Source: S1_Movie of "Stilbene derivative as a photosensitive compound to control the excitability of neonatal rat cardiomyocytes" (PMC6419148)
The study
The authors grow confluent layers of ventricular cardiomyocytes from 1–2-day-old Wistar rats and test how c-TAB, in its trans or cis form and with or without near-UV light, affects their electrical excitability.

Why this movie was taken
It is one of four movies (S1–S4) for one experiment on a cell layer, covering an untreated control, 50 µM trans-c-TAB, UV on the right part of the layer, and washing. The file has no caption; by its order it is probably the untreated control, but this is not certain. The cells are loaded with Fluo-4, a calcium dye that brightens when calcium rises (grey scale), viewed at low magnification through a macro-view microscope. The methods give 50 frames per second; the playback timing of this file and the scale are not stated. The paper does not explain the brighter left and darker right sides or the dark shape at the top.

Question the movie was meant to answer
Does the calcium signal change over time in this layer, and if so, where and in what pattern?

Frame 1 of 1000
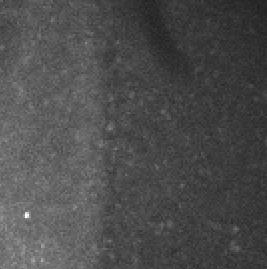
The system is a confluent sheet of neonatal rat ventricular cardiomyocytes, which in such cultures are joined by gap junctions into one excitable tissue. When one cell fires, current passes through connexin channels and brings its neighbours to threshold. Sodium channels drive the upstroke, then L-type calcium channels admit calcium that triggers further release from the sarcoplasmic reticulum through ryanodine receptors. SERCA and sodium-calcium exchange then clear it. Fluo-4 reports that calcium transient, so a travelling excitation should appear as a moving front with a slower decaying tail. The wider experiment asks whether c-TAB and near-UV light alter this excitability; this movie is probably the untreated baseline.

The sheet is already firing as the movie opens. A broad patch in the middle of the brighter side, reaching across the border, has Fluo-4 about 4% above its resting level, while the outer edge of that side, the end near the dark shape and most of the darker side are still at rest. The rise is small because it rides on a bright background, and the eye can easily miss it. The far larger contrast between the two sides is probably uneven illumination or dye loading. Small bright spots are perhaps rounded or dying cells, or trapped dye.

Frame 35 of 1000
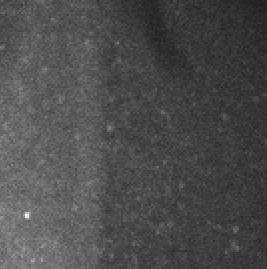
The cardiomyocytes conduct a full calcium wave in this interval. From the middle of the brighter side the front reaches the outer edge within about 0.2 seconds, if the file keeps 50 frames per second, and the outer edge nearer the dark shape fires last, at about 0.35 to 0.45 seconds. Each site stays raised for about 0.35 seconds at half height, then most cells are nearly back to rest as SERCA and sodium-calcium exchange clear the calcium.

The wave also passes the border but weakens there: cells just beyond it rise by about 2%, later than their neighbours, and those further in barely rise. The delay argues against scattered light and fits conduction that is slowing and failing. The border itself does not move, so it is not a wavefront.

One cell well inside the darker side begins its own transient as the wave fades, with no neighbours following. It is either poorly coupled to the sheet or releasing calcium from its own store.

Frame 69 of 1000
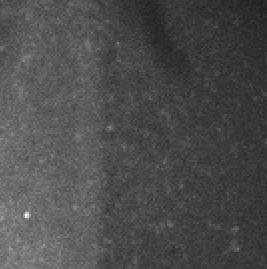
Most of the brighter side has now relaxed, but the sheet is not silent: a strip of cells at its end nearest the dark shape fires at about 1.2 to 1.3 seconds, if the file keeps 50 frames per second. Fluo-4 there rises by nearly 3%. The rise spans the width of the brighter side and does not invade the middle.

This strip lies beside the outer-edge cells that fired last in the previous wave, yet it responds about 0.8 seconds after them. Excitation may have failed to cross directly and arrived by a longer path outside the field, or a separate source may have fired. In other neonatal rat layers, waves blocked at one place go around and resume after a delay (PMC6438583), but no such path is visible here.

A single cell near the border also fires on its own, without its neighbours. The brightest spot is too close to the recording's upper limit for its steadiness to show whether it cycles calcium.

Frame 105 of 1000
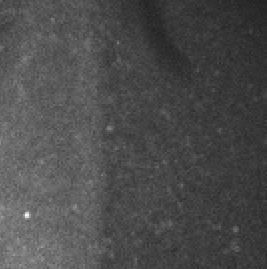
The brighter side is at rest: its cells hold Fluo-4 near baseline, and the strip nearest the dark shape relaxes early in the interval. Its activity appears to reach across to the darker side. A small group of cells beyond the dark shape brightens at about 1.7 seconds, if the file keeps 50 frames per second, roughly half a second after the strip began to fire. The order fits slow conduction along that end of the sheet, although an independent discharge could give the same delay once. Any wider rise on the darker side is no larger than the noise.

Between waves the ventricular cells are probably waiting for a trigger, with calcium pumped back into the sarcoplasmic reticulum. Elsewhere, spontaneously beating neonatal rat monolayers cycled about every 0.6 seconds (PMC3596330), so this sheet is slow; temperature could contribute.

The isolated cells seen earlier fall back to their own baselines while their neighbours stay quiet.

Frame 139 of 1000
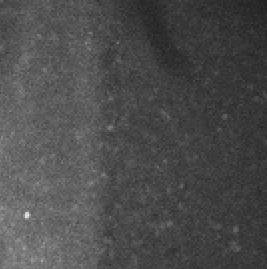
The sheet is resting between waves, but several single cells fire on their own. One on the brighter side, close to the border, rises by about 15% and peaks near 2.5 seconds, if the file keeps 50 frames per second, then decays more slowly than the sheet did. The cell well inside the darker side is rising again at the end of the interval, about 2.1 seconds after its first transient, so it is cycling calcium rather than flickering in the noise. Another, beyond the dark shape, also pulses.

None of these cells recruits its neighbours. In a well-coupled sheet, resting neighbours drain a lone cell's depolarising current through gap junctions, which keeps it from starting a wave. A cell that fires this strongly and alone is more likely poorly coupled, either pacing itself electrically or releasing calcium spontaneously through ryanodine receptors; Fluo-4 cannot separate the two.

The middle of the brighter side has perhaps begun to rise in the last frame, but still within the noise.

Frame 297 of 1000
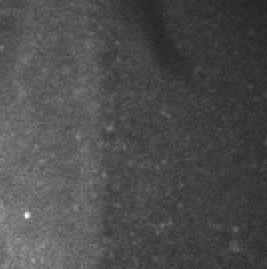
Two calcium waves cross the cardiomyocyte sheet in this interval, about 2.6 seconds apart if the file keeps 50 frames per second. Both start in a broad patch in the middle of the brighter side, toward the end away from the dark shape, at about 2.8 and 5.4 seconds. The patch rises almost at once, so the source is not resolved. Fluo-4 climbs about 4%, the outer edge follows within about 0.2 seconds, and the front then moves some two to three times more slowly toward the dark shape. Lower excitability or weaker coupling there could slow it.

The waves end differently. The first goes on to the outer edge near the dark shape and then the strip beyond, which brightens twice about 0.4 seconds apart; it also crosses the border, losing strength and speed, to reach part of the darker side. The second stops before both the outer edge and the strip, so conduction has blocked there. At the last frame it is still fading at its limit.

The cycling cell on the darker side fires once more alone between the waves, and is dark at the end.

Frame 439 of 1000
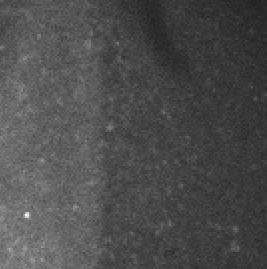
The blocked wave fades, the sheet rests for about two seconds, and another wave then starts in the same part of the brighter side, at about 8.2 seconds and 2.8 seconds after the last start, if the file keeps 50 frames per second. It fills the outer edge within about 0.2 seconds and again slows as it moves toward the dark shape. This time the cells that failed before respond: the outer edge near the dark shape fires, followed almost at once by the strip beyond it. By the last frame the middle has largely relaxed while that end is still raised, so the wave's tail shows its direction.

The block was therefore temporary, not a permanent gap. A longer rest in those cells could have let them recover, although changes in the strength or angle of the arriving front are equally possible.

Fluo-4 returns to its resting level after each wave, so SERCA and sodium-calcium exchange keep pace. Single cells on both sides continue to fire out of step with the wave.

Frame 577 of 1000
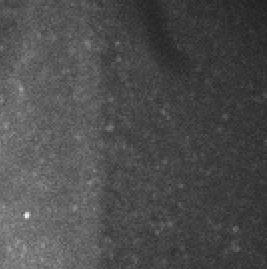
The previous wave finishes at the end of the sheet near the dark shape, and a cell group beyond that shape fires about 0.6 to 0.7 seconds after the strip. The same order was seen earlier, which strengthens slow conduction along this end as the link.

Another wave starts in the usual part of the brighter side at about 10.9 seconds, 2.7 seconds after the last start if the file keeps 50 frames per second. It reaches the outer edge quickly, slows toward the dark shape, and is firing the outer edge near it and the strip beyond as the interval closes. The small spot that becomes clear on the brighter side is a cell inside this arriving front; it rises about 17%, well above the cells around it, so its response is part of the wave.

The spot on the darker side that appears, vanishes and returns is the cell with its own rhythm. Its transients are again about 2.2 seconds apart, and it keeps that interval whatever the sheet does, which fits a cell largely uncoupled from its neighbours.

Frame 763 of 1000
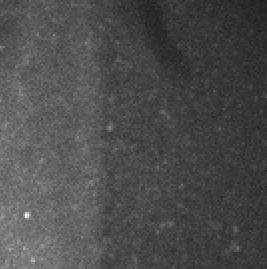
The wave leaves the field at the end near the dark shape, where one cell on the brighter side stays raised longer than its neighbours, and the sheet then pauses for longer than before: 3.8 seconds separate the starts, if the file keeps 50 frames per second. The cell group beyond the dark shape again follows the strip, about 0.75 seconds later.

The next wave, at about 14.7 seconds, begins differently. Two neighbouring patches in the middle of the brighter side rise almost together, so a long band of cells fires within about 0.1 seconds, without the earlier slow approach toward the dark shape. Either two sites fired or excitation arrived from a path not visible here. The wave reaches the outer edge, including its part near the dark shape, but the strip beyond does not respond, so block has returned at that place.

Single cells keep their own rhythms, including the one on the darker side, which fires during the long pause. The steady resting level argues against strong dye bleaching or calcium overload.

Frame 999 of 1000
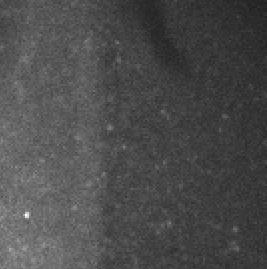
The last wave's remnant crosses slowly into the darker side, where a few cells fire about 0.7 seconds after the border region, if the file keeps 50 frames per second. Most cells beyond do not follow, so conduction dies out there.

The next wave runs the other way. At about 17.4 seconds the strip near the dark shape and the adjoining part of the brighter side fire first, and the front travels away from the dark shape to the far end in about 0.3 seconds. It slows in the same zone that slowed waves coming from the other direction. That zone therefore conducts both ways, and the starting point is not fixed; a second pacemaking site or excitation entering from outside the field could explain the reversal.

The sheet then relaxes and stays quiet to the end, a rest no longer than earlier ones. The rhythmic cell on the darker side fires twice more, each about 2.1 seconds after the one before, and is starting again in the last frame while the sheet is at rest. The layer is excitable and conducts, but unevenly.

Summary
The cardiomyocyte sheet fires seven calcium waves in 1000 frames (20 s if the file keeps 50 frames per second). Depolarisation opens L-type calcium channels, store release amplifies the entry, and gap junctions probably carry excitation onward. Each wave lifts Fluo-4 only about 4–6% on the brighter side, over a bright fixed background, which is why still frames look unchanged. The middle of that side peaks near frames 7, 147, 275, 415, 549, 741 and 889, at intervals of about 2.6–3.8 s, and each site stays raised for about 0.35 s at half height. It then returns to a steady resting level, arguing against lasting calcium overload. Several single cells also pulse with their own rhythms.

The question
Yes, the calcium signal changes, as propagating waves. They fill most of the brighter side and pass its border, but weaken and slow within the nearer darker side; only the second and sixth clearly reach further. The second to fifth start in the middle of the brighter side, spread to its outer edge and slow toward the dark shape. The sixth rises almost together along a long band. The seventh reverses, starting near the dark shape. The first is under way when the movie opens. The strip near the dark shape fails to fire in the third and sixth waves, and responds late, about 0.8 s after its neighbours, around the first. The layer therefore conducts, with patchy block. This fits an untreated layer: the same analysis finds no comparable waves in movie S2. The fourth movie also shows a wave, however, so activity alone does not prove which condition this is. Speed cannot be given without a scale.

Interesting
1. Conduction slows two- to threefold in one zone of the brighter side, in both directions, and fails intermittently beyond it. Uneven coupling, non-conducting cells or low excitability could explain this. In other neonatal rat layers, many non-conducting cells slow waves and block them locally (PMC6438583). I am confident of the slowing and the block, but unsure of the cause. Connexin-43 and fibroblast staining of this zone, with paced voltage mapping, would test it.

2. The wave's starting site changes. Competing pacemaking sites, or waves entering from outside the field, are both possible, because the early patches rise too broadly to locate a source. A wider field at a higher frame rate would separate them.

3. A cell in the darker side pulses about every 2.1 s (nine complete transients and a tenth starting), one beyond the dark shape about every 1.4 s, and one inside the conducting side about every 3.5 s, all out of step with the waves. They are probably poorly coupled cells, pacing electrically or releasing store calcium. I am confident of the rhythms, less so of the mechanism. Dye transfer, ryanodine-receptor block and simultaneous voltage imaging would tell them apart.

